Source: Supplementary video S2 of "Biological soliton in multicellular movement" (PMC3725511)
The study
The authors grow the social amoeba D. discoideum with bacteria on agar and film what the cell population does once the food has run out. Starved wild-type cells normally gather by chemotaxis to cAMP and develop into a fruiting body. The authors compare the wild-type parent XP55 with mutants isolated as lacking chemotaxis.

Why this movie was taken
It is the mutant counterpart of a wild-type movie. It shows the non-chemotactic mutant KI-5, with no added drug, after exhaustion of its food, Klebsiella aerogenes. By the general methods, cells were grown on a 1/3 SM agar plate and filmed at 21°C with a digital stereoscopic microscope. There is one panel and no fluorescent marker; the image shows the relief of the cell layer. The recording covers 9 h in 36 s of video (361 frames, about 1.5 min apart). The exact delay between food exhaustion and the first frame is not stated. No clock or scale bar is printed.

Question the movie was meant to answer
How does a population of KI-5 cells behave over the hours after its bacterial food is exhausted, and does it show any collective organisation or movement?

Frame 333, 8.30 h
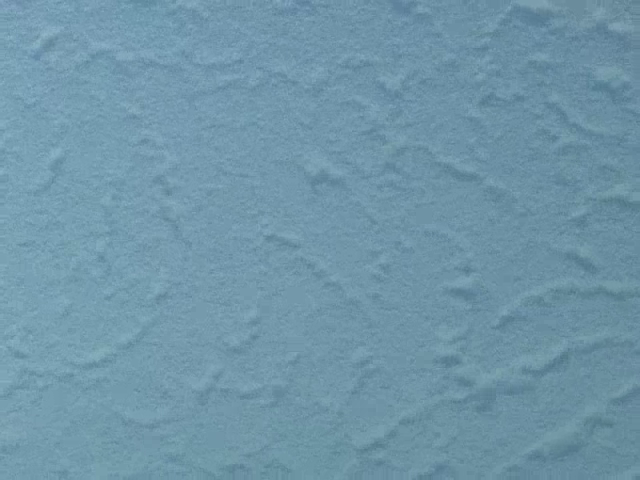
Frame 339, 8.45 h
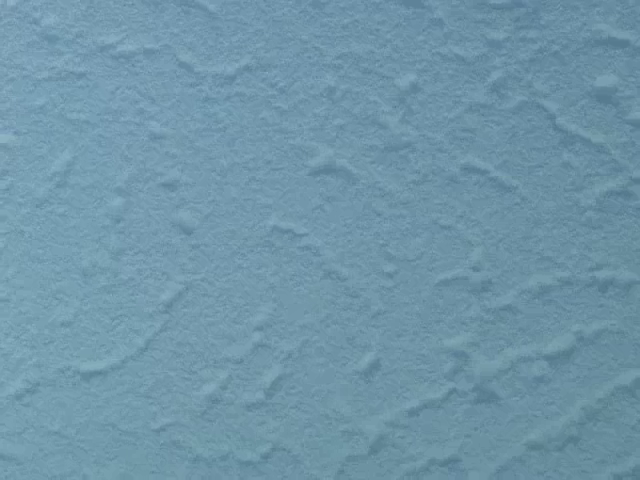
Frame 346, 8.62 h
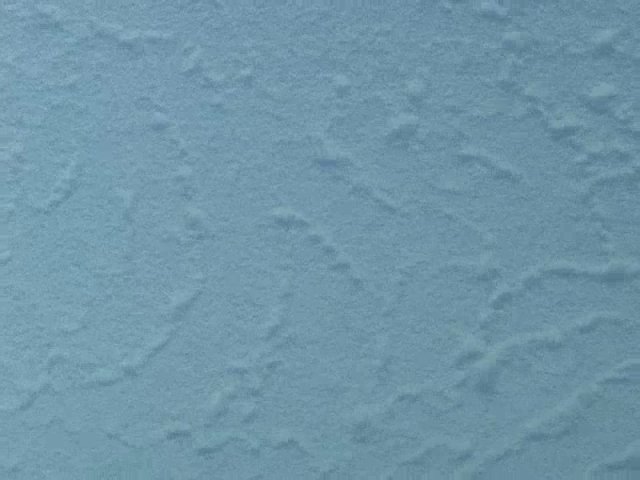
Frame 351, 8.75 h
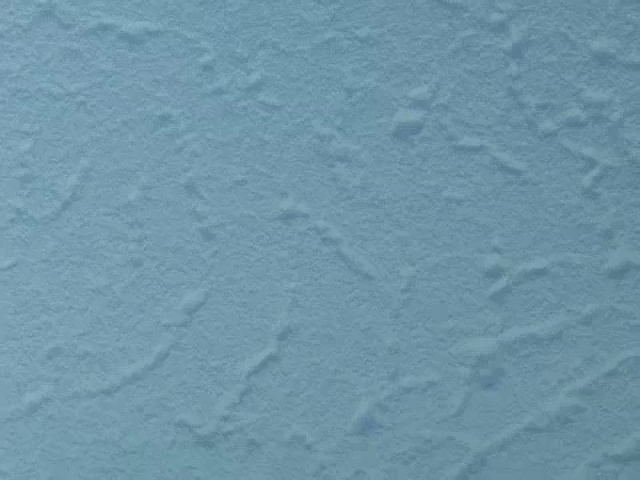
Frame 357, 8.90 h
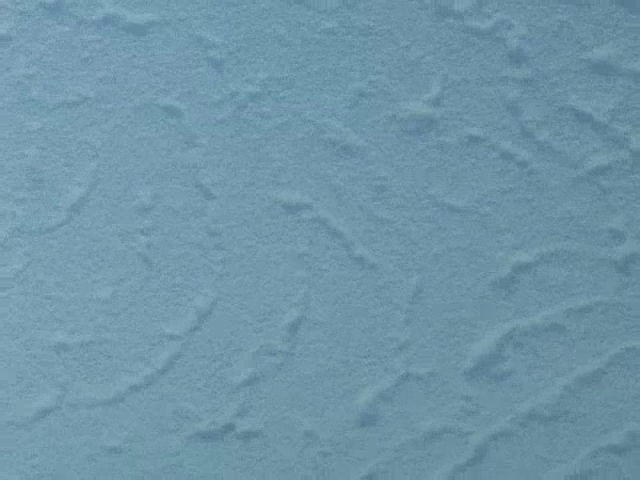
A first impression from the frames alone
Two opposed cell ridges overlap and re-emerge on their original courses. Seen: two slanted ridges with opposite headings close up from about 8.3 h, lie together as one bold ridge near 8.45 h, break into clumps near 8.6 h and are separate again by about 8.85 h, each beyond the other's starting side. Known: cell groups that meet and adhere usually merge, or change direction through contact inhibition of locomotion. Inference: KI-5 groups keep heading and form through a collision, like solitary waves. Either the cells interpenetrate or each front is rebuilt from the other's cells, and relief alone cannot tell these apart.

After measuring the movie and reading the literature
Colliding slime-mould ridges reappear on both sides
In one collision in this movie two moving ridges of starved mutant slime-mould cells meet, pile up for several minutes and come out again on both sides, which is the collision behaviour the source paper already reports and explains by cells from both ridges merging and then leaving in either direction.

First the limits. Which cells make up the emerging ridges cannot be tested in this movie, because nothing is labelled, and an automatic search for other crossings in it was unreliable and found both outgoing ridges at only 3 of 83 candidates. The claims below cover the collisions counted, not KI-5 ridges in general.

After its food is gone, KI-5 cannot aggregate, and its cells gather into ridges that travel across the plate. The first reader saw two ridges meet near the upper right, overlap and reappear. That one event is really there. The ridges close between frames 329 and 336, form one bold ridge at 338-344, clump at 345-350 and are two parallel ridges by 355-359. Kymographs show an X, complete at one of six positions; fitted speeds there are 1.6-1.9 px per frame coming in and 1.3-1.9 going out. The compression refresh does not create it.

Of two other recorded collisions, S4 repeats it, with both outgoing ridges above noise on 16 of 19 rows. The collision in S12/S13 merges and starts to broaden, but the recording ends before two ridges are clearly apart. Wild type forms streams and fruiting bodies.

The interpretation is half right. Ridges leave on both original headings, but relief cannot tell passing from reflection, and my amplitude test in S4 failed to. The paper's labelled cells, in another collision, include some that kept and some that reversed direction. So mixed rebuilding is the best explanation; applying it to S2 is inference.

None of this is new. Survival of ridges through collision is a headline claim of the source paper (Figs 1c and 4, S4, S12, S13), contrasted there with myxobacterial ripples and repeated in eLife 2020. I viewed all five figures and Fig. S1.

One detail is not stated in what I read. In the single S4 collision the ridges lose time: lag was positive on 13 of 13 and 12 of 12 early-meeting rows, and speed fell on 11 of 13 and 11 of 12. In S2 only the down-left ridge lags (9-13 px) more than the error of -4.5 to +3.2 px seen before collision; the other, at 3-5 px, does not. Rows are not independent and slowing could be ageing. It is a lead at 25%, with cause untested, that many isolated collisions would decide.

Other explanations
(1) Pure interpenetration, every cell keeping heading: against it, the reversing cells of Fig. 4, in a different collision; untestable in S2; about 8%. (2) Pure reflection, as the paper describes for myxobacterial ripples: gives the same X in relief; against it, the cells of Fig. 4 that kept heading; untestable in S2; about 5%. My S4 amplitude profiles did not separate these: Spearman in-out -0.33 and 0.02 for passing, 0.09 and -0.37 for reflection, none supporting either. (3) One ridge fades and another arises nearby, or compression: against it, continuous tracks with similar speeds and the S4 repeat; for it, only 1 of 6 kymograph positions is complete and the automatic search rarely found passing; about 7%. (4) Permanent merger of the ridges: excluded in S2 and S4 by re-separation; not settled in S12/S13, which end too early.

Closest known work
Nearest: PMC3725511 (opened, the source): same strain and phenomenon, a dedicated movie and a labelled-cell test; only the particular collision differs. PMC7213982, Hayakawa et al. eLife 2020 (opened, passages): same KI-5 bands, 'When two bands collide, they appear to pass through each other, retaining their shapes'; adds slow alignment of bands and contact following locomotion; no collision delay in the passages read. PMC13710842, Nat Commun 2026 (opened, passages): KI travelling bands and spirals, two-cell collisions align; band crossing not treated in the passages read. What is left as new: only a possible delay and slowing at collision.

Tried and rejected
Automatic search for crossings in S2: 83 candidates, both outgoing arms in 3, one in 12, none in 68. Speeds hit the search limit and the random-control 90th percentile (1.87) exceeded the median incoming score (1.54), so it is no reliable rate either way; it did recover the focal event (frame 335, x 557, y 125). Amplitude-profile correlation in S4: uninformative. First S4 lag estimate used overlapping rows and rows that had barely collided; replaced by a check. Fits to the non-colliding S4 band failed where it is faint, on about 10 of 16 rows.

